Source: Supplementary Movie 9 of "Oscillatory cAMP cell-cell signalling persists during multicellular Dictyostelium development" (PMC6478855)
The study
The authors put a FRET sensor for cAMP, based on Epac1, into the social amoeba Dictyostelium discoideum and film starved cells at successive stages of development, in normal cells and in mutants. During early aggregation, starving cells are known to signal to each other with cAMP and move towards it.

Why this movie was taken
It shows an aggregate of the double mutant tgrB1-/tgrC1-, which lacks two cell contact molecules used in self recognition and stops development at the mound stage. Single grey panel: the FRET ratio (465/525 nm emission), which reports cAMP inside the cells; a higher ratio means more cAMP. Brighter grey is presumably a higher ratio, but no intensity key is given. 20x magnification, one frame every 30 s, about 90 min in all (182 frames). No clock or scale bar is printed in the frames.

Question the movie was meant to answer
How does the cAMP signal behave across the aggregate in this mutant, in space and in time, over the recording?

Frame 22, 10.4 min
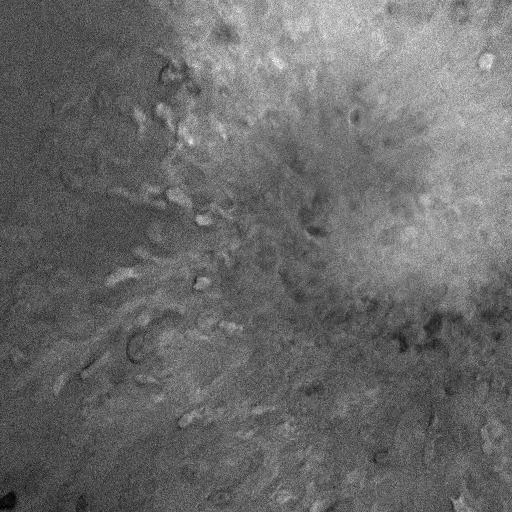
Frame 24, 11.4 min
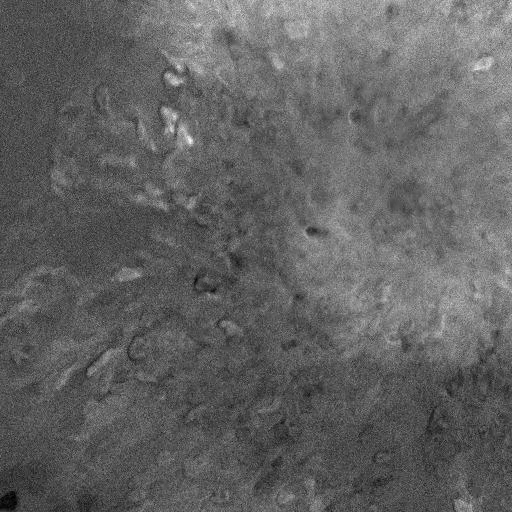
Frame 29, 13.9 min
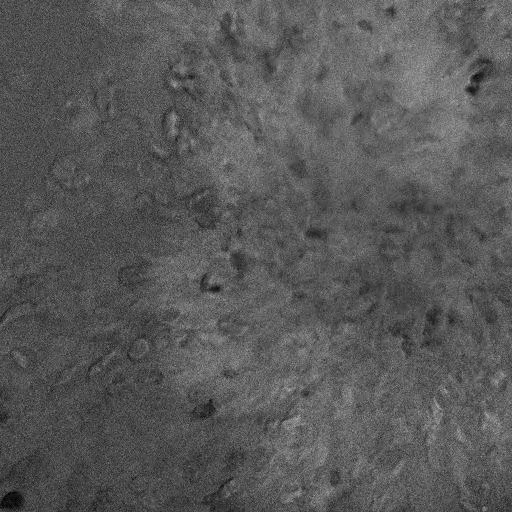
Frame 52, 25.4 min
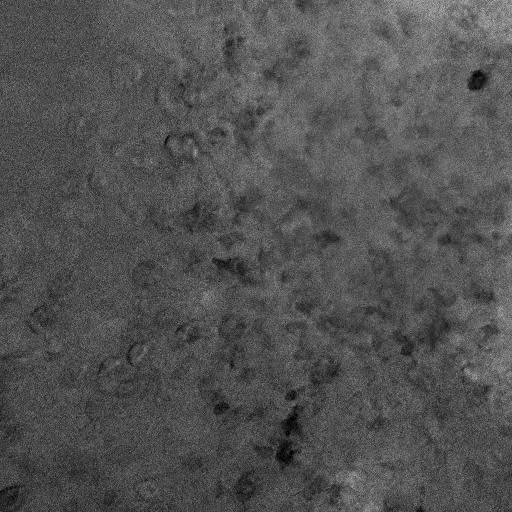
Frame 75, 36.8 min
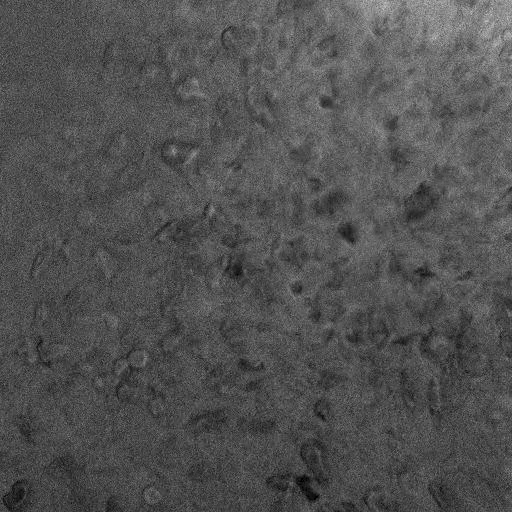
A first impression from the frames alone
A cell with no visible cAMP response still travels with its neighbours and changes shape for about 40 min. Seen: a compact low-ratio cell next to the core at 9.9 min stays low while excited tissue surrounds it at 10.4 to 12.4 min. What appears to be the same cell is present through about 51 min. It changes from elongated to triangular to compact and shifts slowly and steadily toward the upper lateral side, the side from which later waves enter. Known: chemotaxis to cAMP uses receptor and G-protein signalling and does not need the cell's own ACA burst. Inference: this may be a living cell that does not relay but is still guided, or one pulled along by neighbours. Either would be informative where TgrB1-TgrC1 contact is missing. Earlier notes treated it only as possibly dead or lacking sensor.

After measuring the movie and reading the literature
A "silent" dark cell that brightens with waves
One dark cell beside a cAMP spiral, thought to travel without responding, brightens when strong waves pass (though less than its neighbours in one of them), then sits for about 35 minutes in tissue that has no strong wave, so the movie does not show movement without a response.

First, the limits. Whether this cell has working sensor, and how much light is its own, needs raw channels that are not available. The late weak wave speaks against an ordinary response. Everything rests on one cell.

Dictyostelium cells can climb a cAMP gradient without making their own cAMP burst, so a silent yet travelling cell in a mound without TgrB1-TgrC1 would be worth knowing. The first reader proposed one.

The object is real. A small dark body beside the first spiral's core is securely followable for about 28 min (f28-84), probably from f12; after f85 it may be another cell. It changes outline and shifts right, later also up.

"No visible cAMP response" fails. The cell brightens in 2 of 2 strong waves. In the one cited, tissue goes 99-121-91 and the core 52-65-52. The track is doubtful just then, so I measured the darkest pixels of a fixed box instead: 55-66-55, then 45. In the previous wave, if it is the same cell, it rises from 70 to 123. It looks silent because it always starts about 40 grey darker. For the following 35 min its tissue stays at 81-94 grey, so silence there is no evidence.

The response is not quite ordinary. It is one frame late with slope 0.64; only 0.5% of 380 random tissue points are as shallow, and 4 are as late. Three of fifteen other dark objects are similarly shallow. In the late weak wave, tissue rises about 13 grey and the tracked object does not clearly rise, although its identity is then uncertain. A damped cell, or a passive body lit by neighbours, therefore remains possible. The core is darker than empty background (about 41 against 78), which suggests sensor at low cAMP, by inference only.

Its movement is mostly shared. Tissue patches account for about 60% of its rightward travel at f52-84 but only a tenth at f28-52, where a shape change inflates the cell's value. Among 22 dark objects tracked from f31 to f84, 18% go as far right. An active part is possible, unproven.

The paper does not mention this cell. Movement without cAMP oscillation is already shown for acaA-null populations (PMC6345914). What remains is one dark, probably damped but responding cell in drifting tissue; relay failure, guidance and any role of Tgr are untested.

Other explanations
1. Live cell with a markedly reduced response that still moves actively (about 17%). For: slope 0.64 with lag (0.5% of 380 random points are as low), flat late wave, rightward movement exceeding tissue in f28-52. Against: it is not silent in either strong wave; only one wave tests it with near-secure identity; 3 of 15 other dark objects have similar slopes.
2. Dead, autofluorescent or sensor-free body carried by the sheet and lit by out-of-focus tissue (about 20%). For: slope below 1, widefield thick tissue, tissue flow. Against: near-full wave 2 amplitude, the lag, changing outline, part of the displacement not matched by tissue. Not excluded.
3. Several cells joined in one track: about 50% for f21-104 and 15% for f28-84; not exclusive of the others. For: switches at f85-88 and f100-107.
4. Stage drift or splice before f111: under 3%. No duplicate frames, the only field jump is at f111-112, patches share no single displacement.

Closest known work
Nearest opened: PMC6345914 (passages). acaA-null cells given cAMP pulses aggregate and form migrating slugs with no cAMP oscillations. Same idea (movement without own cAMP pulses), shown in populations with a genetic control; differs in Tgr status and stage. What would be left as new, a single non-relaying cell guided without Tgr contact, is not shown here.
PMC6478855 (source, opened): variable coupling of own cAMP and speed; no non-responders.
PMC4404348 (opened, passages): tgrC1- cells mixed with wild type or suppressor; location and spores, not cAMP.
PMC7213982 (search abstract only): contact following locomotion in a mutant lacking chemotaxis.
PMC3642071 (search abstract only): signal relay and group migration.

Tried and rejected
Whole-track regression after f34 is uninformative as tissue hardly changes (slope 0.06, r 0.04). Grey-to-ratio calibration from the Fig. 5d circle as I placed it gave r 0.56; a searched disc gave 0.96 but was chosen to fit and read by eye, so no ratio value is claimed. Patch flow passed a shift control (1.5, -2.3 recovered as 1.52, -2.21) but out-of-focus texture may bias it low. Three other weak-slope dark objects also rise with waves, so they cannot serve as a proven-dead control; none was available. Automated counts in other movies rejected as noisy. Side note: Fig. 5b and c resemble frames near 56 and 58 min, not 15 min apart; not pursued.

